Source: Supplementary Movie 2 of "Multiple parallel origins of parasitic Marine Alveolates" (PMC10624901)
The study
The authors collect marine alveolates (MALVs, dinoflagellate relatives known mostly from environmental rRNA sequences and thought to be parasites) and free-living relatives, image them alive, and sequence transcriptomes from cultures and single cells to place them in the tree and look for plastid genes.

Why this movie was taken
It records, before lysis for sequencing, one wild host cell, the dinoflagellate Polykrikos sp., carrying a MALV-I parasite called Ichthyodinida sp. 1. The cell came from a 20 µm mesh plankton tow near Quadra Island, British Columbia (October 2022), and was picked with a drawn-out glass pipette and washed in 0.2 µm filtered water. Single panel, transmitted light microscopy (the paper's live imaging used DIC objectives; which microscope was used here is not stated). No stain or fluorescent marker; no treatment. No clock or scale bar in the frames; frame interval not stated. About half of the 900 frames are distinct.

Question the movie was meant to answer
What do the living host cell and the parasite within it look like, in shape, size, position and surface texture?

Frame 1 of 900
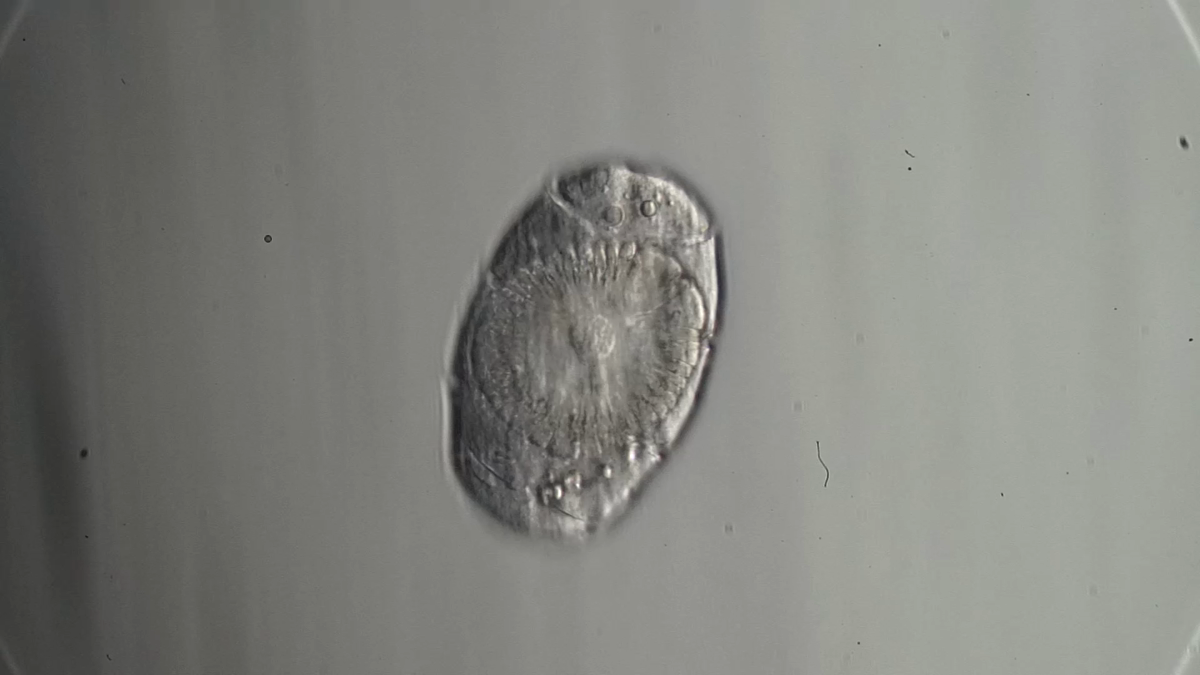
The host, Polykrikos, is a predatory dinoflagellate built as a pseudocolony: several zooids fused into one body, each with its own flagella and grooves, sharing cytoplasm and fewer nuclei than zooids (P. kofoidii has eight flagella but two giant nuclei; PMC6351617). It normally swims and engulfs prey, some species firing nematocysts. Parasites of this wider group take up food inside a cell as a growing trophont, then form flagellated dinospores that seek new hosts (PMC13350157). The movie documents this one infection alive, so that its anatomy can be matched to the sequences obtained after lysis.

Here the infection is well advanced in size: a single rounded body, most likely the trophont, fills the middle of the host and spans over half its length and nearly its whole width, leaving host cytoplasm mainly as caps at the two ends. Its periphery carries close-set, finger-like lobes and striations converging on a paler middle, where a small grainy oval lies beside a dark slit, possibly a nucleus. The lobes could be surface folds that enlarge the uptake area, though that is a guess. A food vacuole or one of the host's own giant nuclei are the main alternatives, but the ordered radial architecture with a body at its centre argues against both. The host still has an intact outline, with shallow notches probably marking its grooves, bright droplets, perhaps lipid, near one end, and two round, clear-edged bodies, probably vacuoles or droplets, at the other. Neither motility nor dinospores can be judged from this frame.

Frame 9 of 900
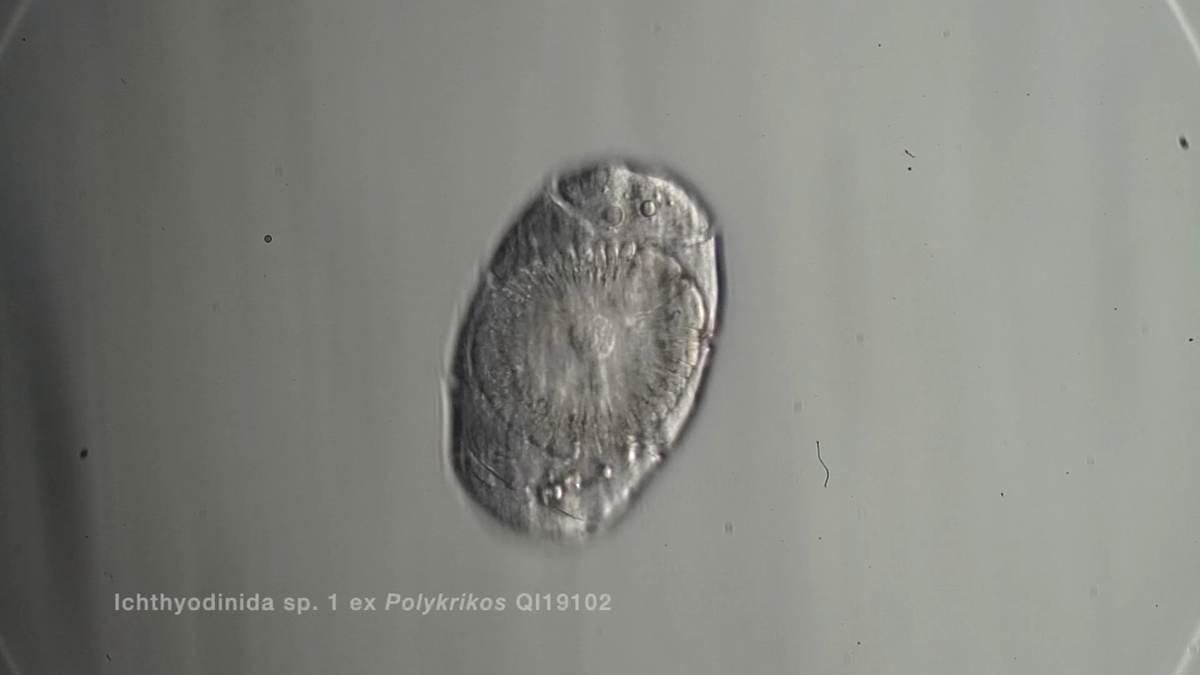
Host and parasite hold still over this short stretch. The Polykrikos keeps its outline and position, and the parasite's peripheral lobes, radial striations and central oval stay where they were, with no sign of contraction, rotation or cytoplasmic streaming. A healthy Polykrikos would normally swim, so the host is at least not propelling itself now. The infection, handling or confinement on the slide could each explain that, but with so few distinct frames and an unknown interval, this could also be too brief to reveal slow movement, and stillness does not show that either cell is dead.

The one addition is the caption naming the pair as Ichthyodinida sp. 1 from Polykrikos. It fits the reading of the large central body as the parasite, although the label does not point to a particular structure.

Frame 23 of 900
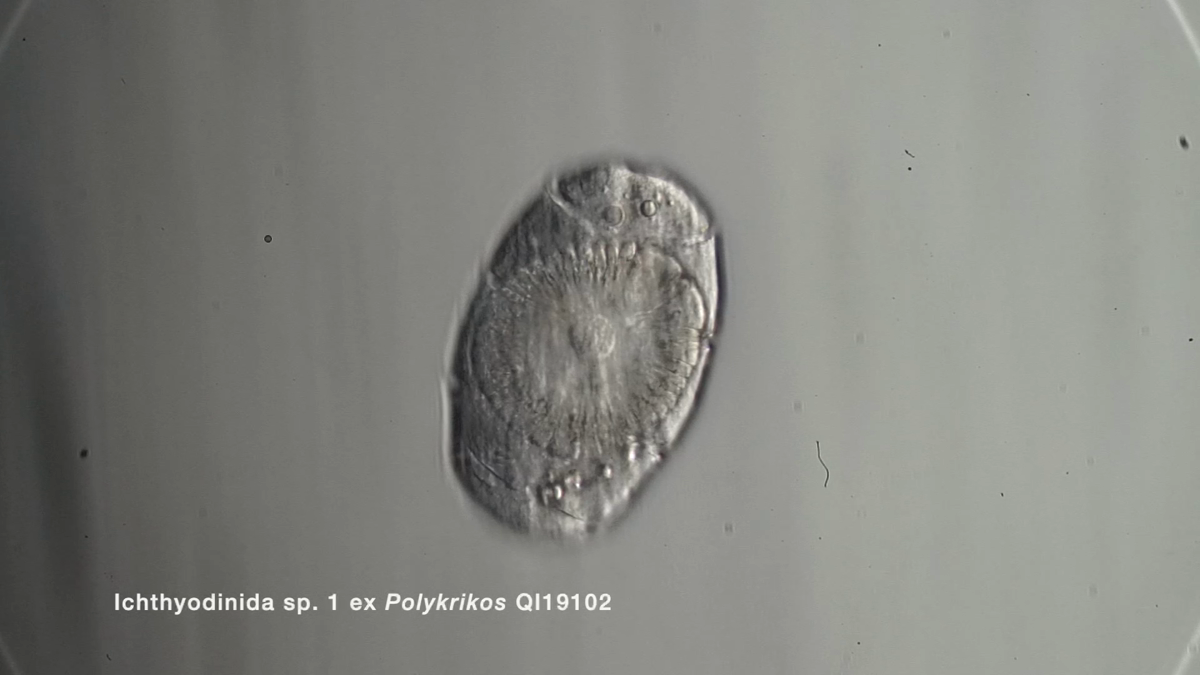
Neither the Polykrikos nor the parasite visibly changes over this interval: the host's outline and the parasite's marginal lobes, striations and central oval all hold their places, and only the caption brightens. The host shows no swelling, blebbing or leakage of cytoplasm, so its surface is probably still holding after pipetting and washing. Dying dinoflagellates often round up and burst, and nothing like that is visible here, though an intact outline does not prove that the host is metabolically active.

The parasite also keeps a sharp boundary against the remaining host cytoplasm and shows no cleavage into spores. That fits a trophont still in its feeding phase, but growth and nuclear division could be far too slow for this stretch to show. Any beating flagella are not resolved, so the lack of swimming does not tell us whether the host's flagella have stopped or been lost.

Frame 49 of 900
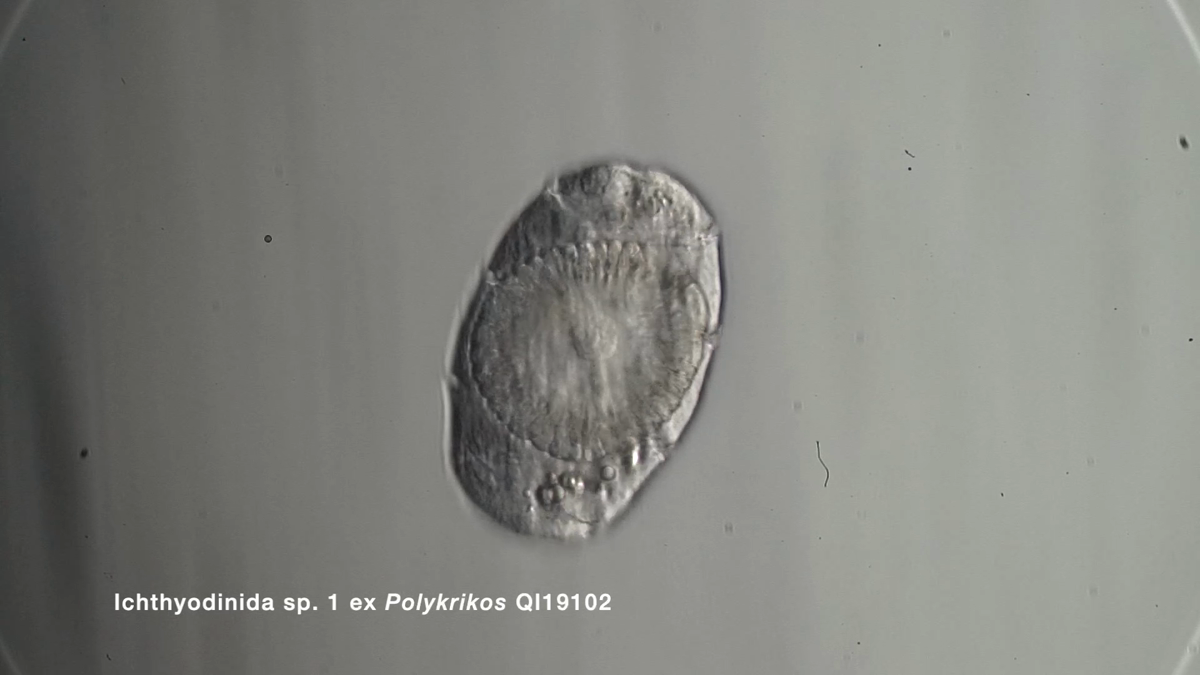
The trophont now shows its lobed edge in a different optical section. Host outline and position hold while internal detail changes all at once, so this is refocusing rather than cell movement. At this level a nearly continuous scalloped margin rings the trophont, with striations running inward from the lobes. Finding the lobes at two depths suggests that they are ridges or folds over much of its surface, not a local fringe, and further weakens the food-vacuole reading. The central oval is fainter but still present, which fits an internal body such as a nucleus.

In the Polykrikos, a transverse line meeting a marginal notch beside the parasite probably marks a groove, so some surface organization persists despite the large parasite. The droplets at the opposite end now resolve as round, refractile inclusions, consistent with lipid.

Until the abrupt focal shift just before this frame, both cells held still through a live stretch, so the host really was not swimming, although an unknown interval still leaves slow movement open.

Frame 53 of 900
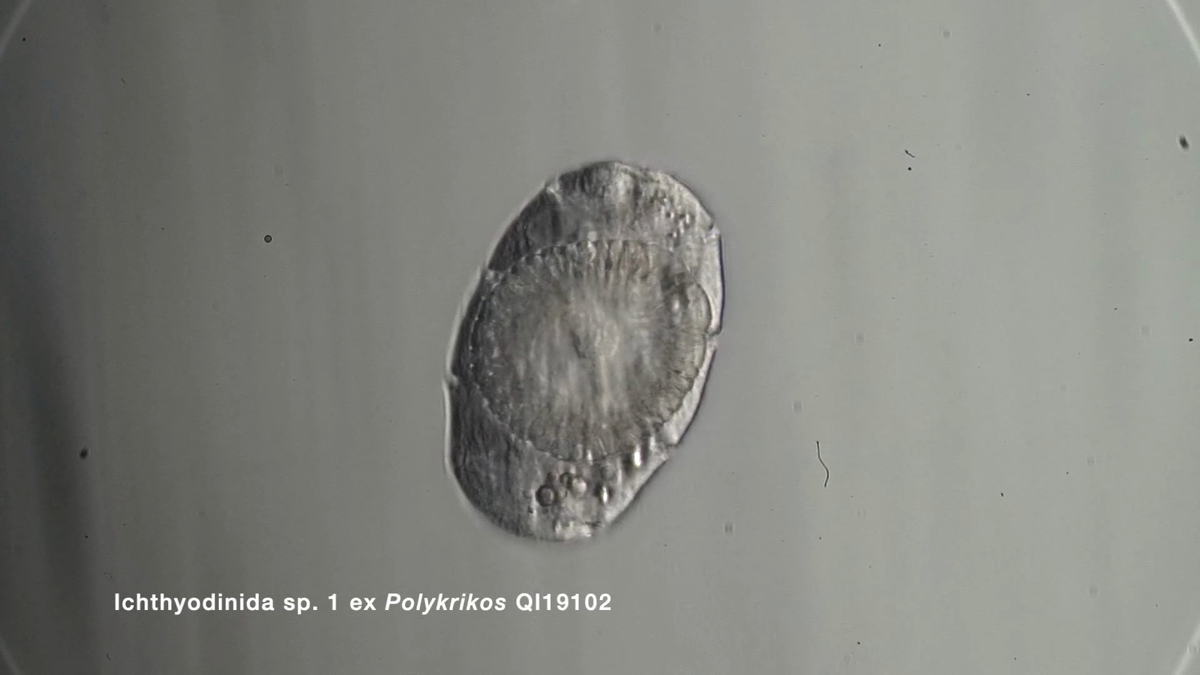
The trophont now appears bounded by a fine, smooth contour just outside its lobe tips, clearest toward the host's small-granule end, while the lobes there lose some sharpness. Host outline and parasite position hold as details sharpen and fade together, so this is a further focal step, not cell movement. The contour could be the parasite's own outer covering or a host-derived vacuole membrane around it; transmitted light cannot separate them. If it is continuous, food would have to cross it before reaching any folded uptake surface.

The striations and faint central oval persist through this depth, supporting a body organized in three dimensions. In the Polykrikos, a group of small refractile granules comes into focus in the cap that held the two larger round bodies at the start, and the larger droplets remain in the other cap. Each cap therefore stores inclusions at several depths. The transverse line I read as a groove is now less distinct, and part of it may instead belong to the parasite's boundary.

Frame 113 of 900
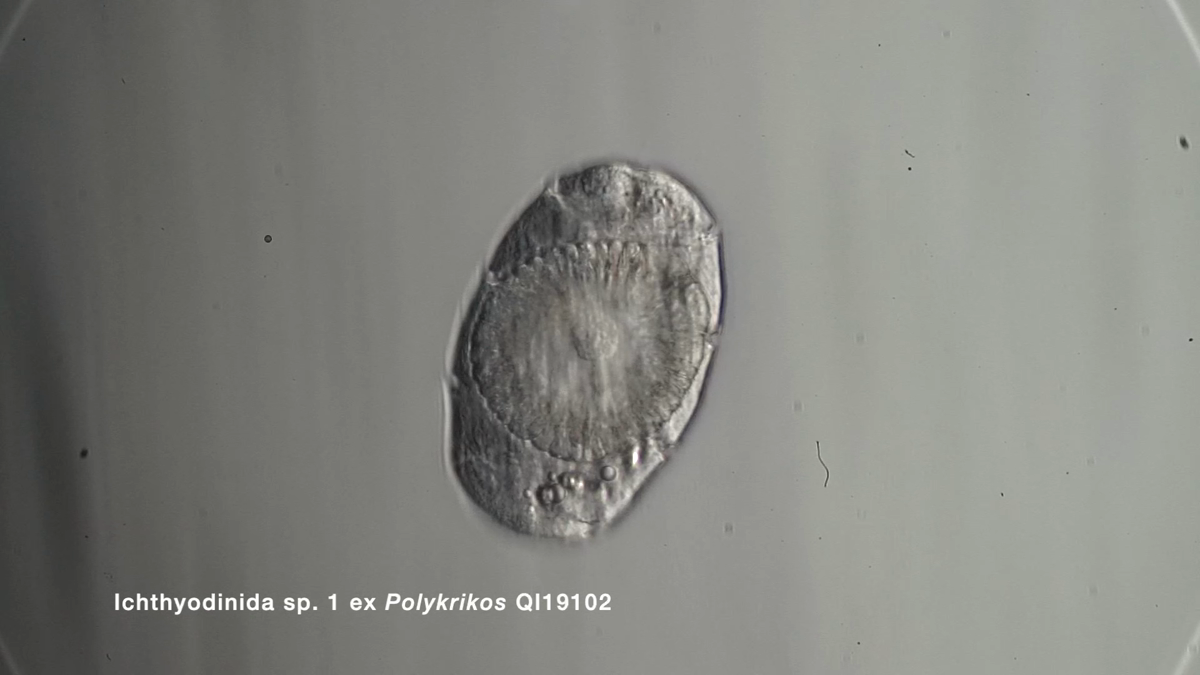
The trophont keeps its architecture as the focal plane travels to a level where its lobed margin blurs, then back to one where the scallops are crisp around most of its edge. The lobes return to the same places, so this is optical sectioning, not folding or contraction. The central oval is clearest with the sharp margin, showing as a rounded, grainy body with a dark slit along one edge, where the other level had little more than the slit. It therefore probably lies deep inside the parasite, which favours a nucleus over a surface feature, though no chromosomes can be made out.

The fine contour outside the lobes remains evident mainly toward the small-granule end, so a continuous covering is still unproven. A smooth, elongated body persists between the trophont's flank and the Polykrikos surface; it could be a vacuole or a displaced host nucleus.

The host still holds its position and is not swimming, although its flagella remain unresolved.

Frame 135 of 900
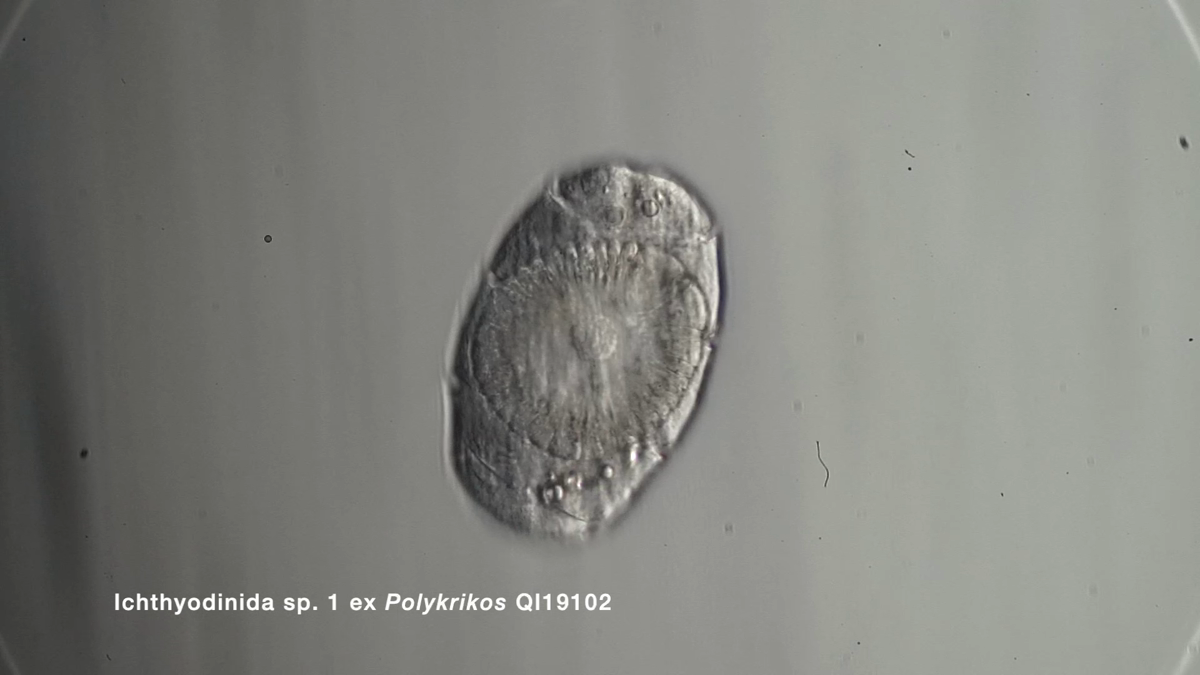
The central body of the trophont now stands out best as a rounded, coarsely grainy structure with a knobbly edge, about a fifth as wide as the trophont if the dark slit marks its far side, while the striations still run from the lobed margin toward it. Host outline and lobe positions hold as focus continues gradually back toward the level where the movie opened, so this is neither growth nor movement. The grain would fit a nucleus with condensed chromatin, as many dinoflagellate relatives have, but without a DNA stain a cluster of inclusions remains possible. One such body, with no sign of partitioning, still suits an undivided feeding stage.

In the Polykrikos, the two round, smooth-edged bodies seen at the start return to focus in the small-granule cap, probably vacuoles or droplets. That they come back unchanged shows that they were out of focus in between, not consumed. A fine curved line now seems to pass outside the elongated flank body; if it is the parasite's boundary, that body may lie within the parasite's compartment, making a displaced host nucleus less likely.

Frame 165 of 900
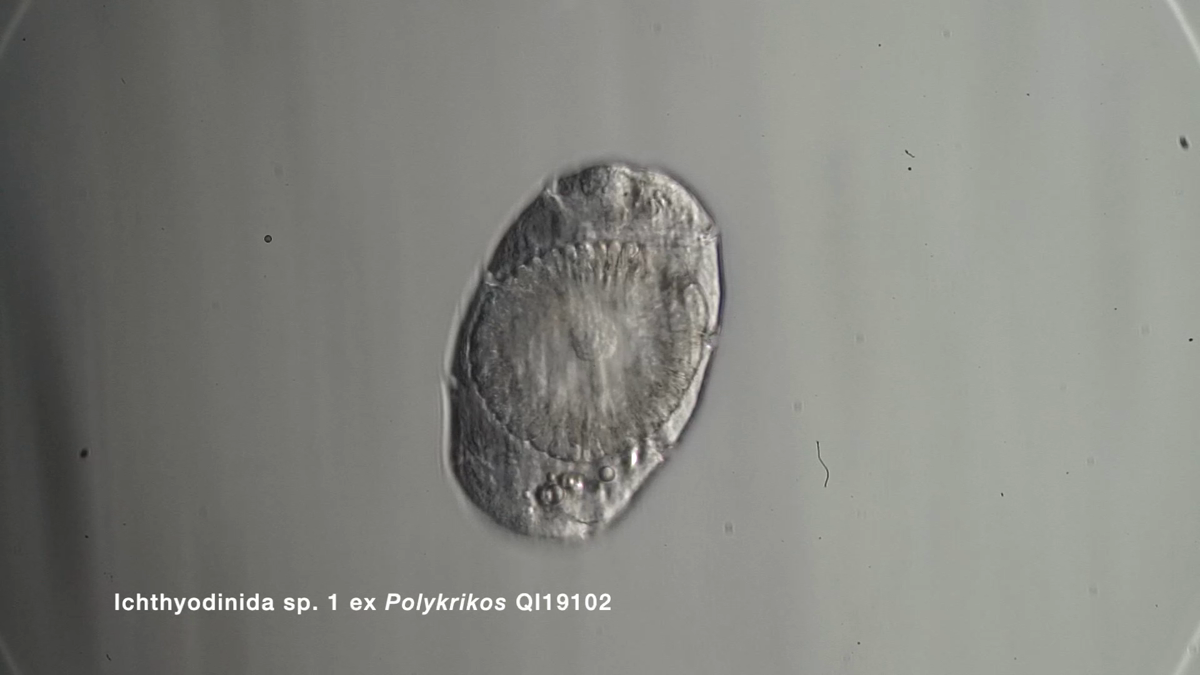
The trophont's lobes now form an almost complete scalloped ring, including the edge facing the host's droplet-rich cap, where the margin was ragged before. Focus first continues to the level of the opening view, where the grainy central body is sharpest, then turns back toward the lobed margin, all with the host outline fixed, so the parasite has not moved. Many lobes are club-shaped, with rounded tips narrowing into the inward striations. The two features are therefore probably one architecture: deep radial folds or finger-like extensions with clefts between them. That would greatly enlarge the surface facing host cytoplasm, although uptake there is not shown. The single grainy central body fades slightly after the turn but stays put, with no sign of division.

In the Polykrikos, the transverse line from the marginal notch still lies outside the lobe tips, which supports the host-groove reading I had doubted. Around the turning level a second line runs inward from a notch on the opposite shoulder of the same cap, probably another stretch of groove.

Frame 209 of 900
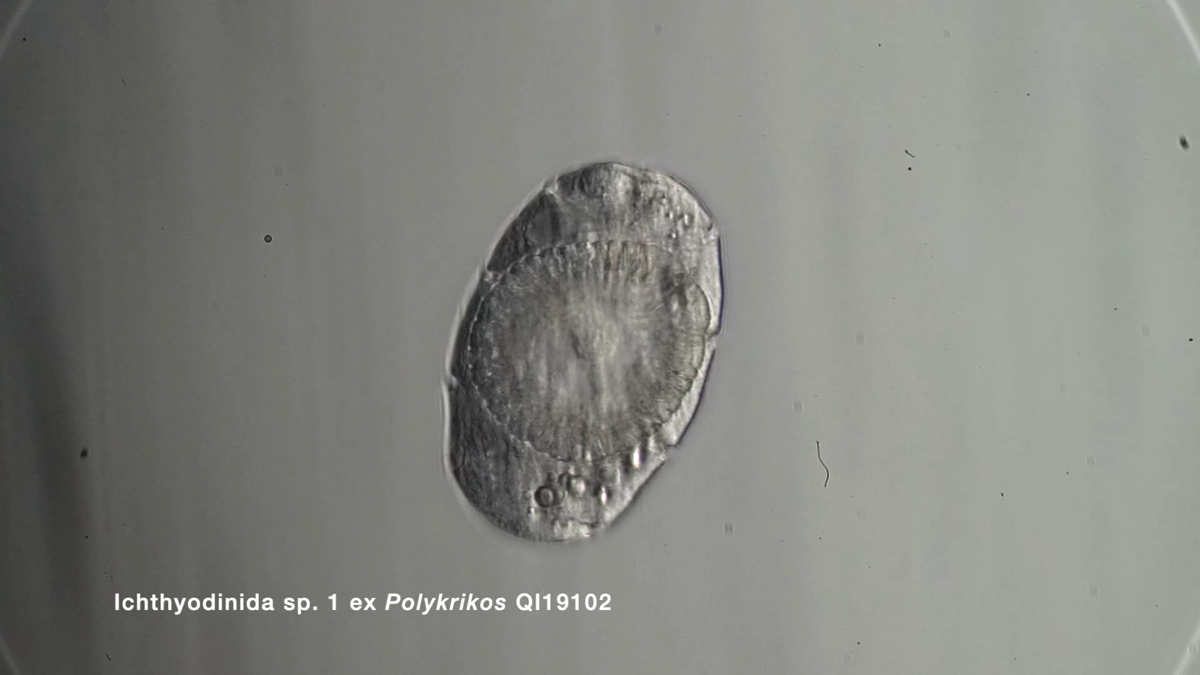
The trophont now shows a smooth, curved boundary just outside its lobes, running along the small-granule cap and down around the flank. The host outline stays fixed while the transverse groove line and the central body fade, so this is a gradual focal change that then settles, not cell movement. Because the contour follows the parasite's curvature and stays sharp as the groove line fades, it is a separate structure from the groove. It is probably the parasite's outer covering or a vacuole membrane around it, with the lobes lying beneath. The folds may therefore face a thin enclosed space rather than host cytoplasm directly.

The line also seems to enclose the elongated flank body, which blurs here. This favours a structure within the parasite's compartment over a displaced host nucleus, though overlap in depth could mislead. In the Polykrikos, scattered small droplets sharpen in the cap, and its surface remains intact.

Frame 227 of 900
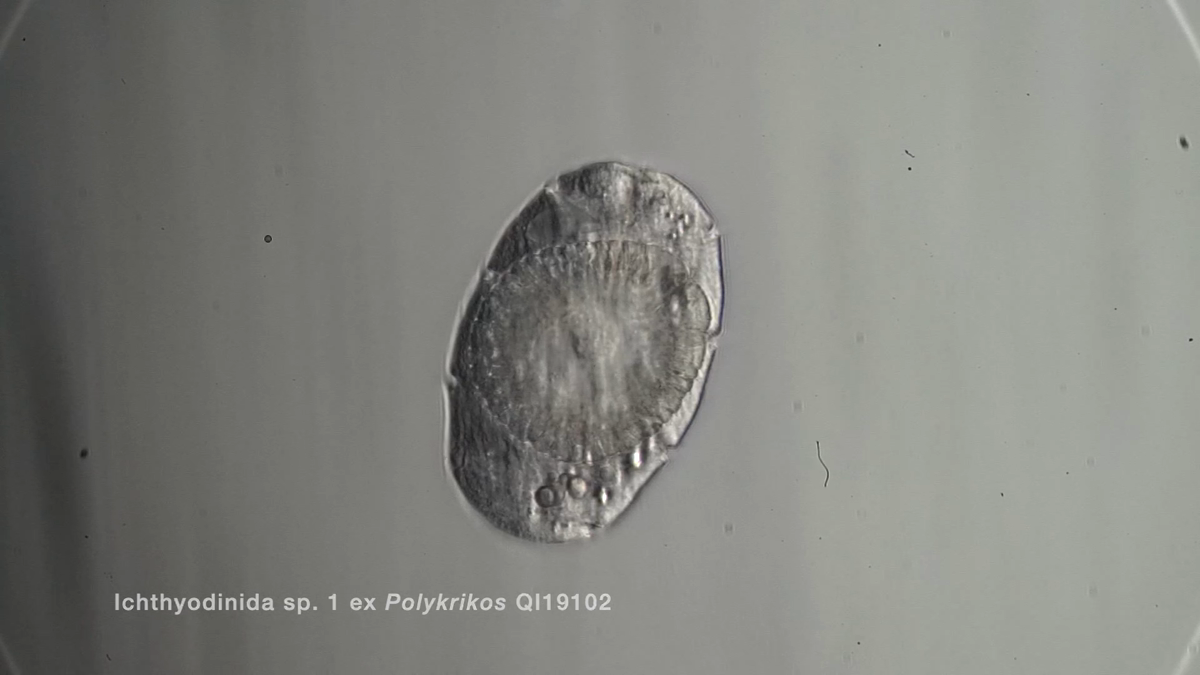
Neither cell visibly moves or changes shape over this interval. A slight refocus sharpens the Polykrikos's rim and marginal notches, plus the round droplets in its larger-droplet cap, while the trophont's lobes soften. The notches keep their places on both flanks, so the host probably retains parts of its grooved pseudocolonial surface despite the parasite filling its middle. No flagella are resolved in them.

On the flank opposite the elongated body, a row of small bright points follows the trophont's edge and persists throughout. These could be lobe tips cut across, which would fit finger-like extensions better than long continuous ridges, but granules beneath the parasite's covering would look similar. The central body has returned to a dark slit, as at an earlier focal level, and the trophont remains undivided. That suits a feeding stage, though growth or uptake could proceed too slowly to see here.

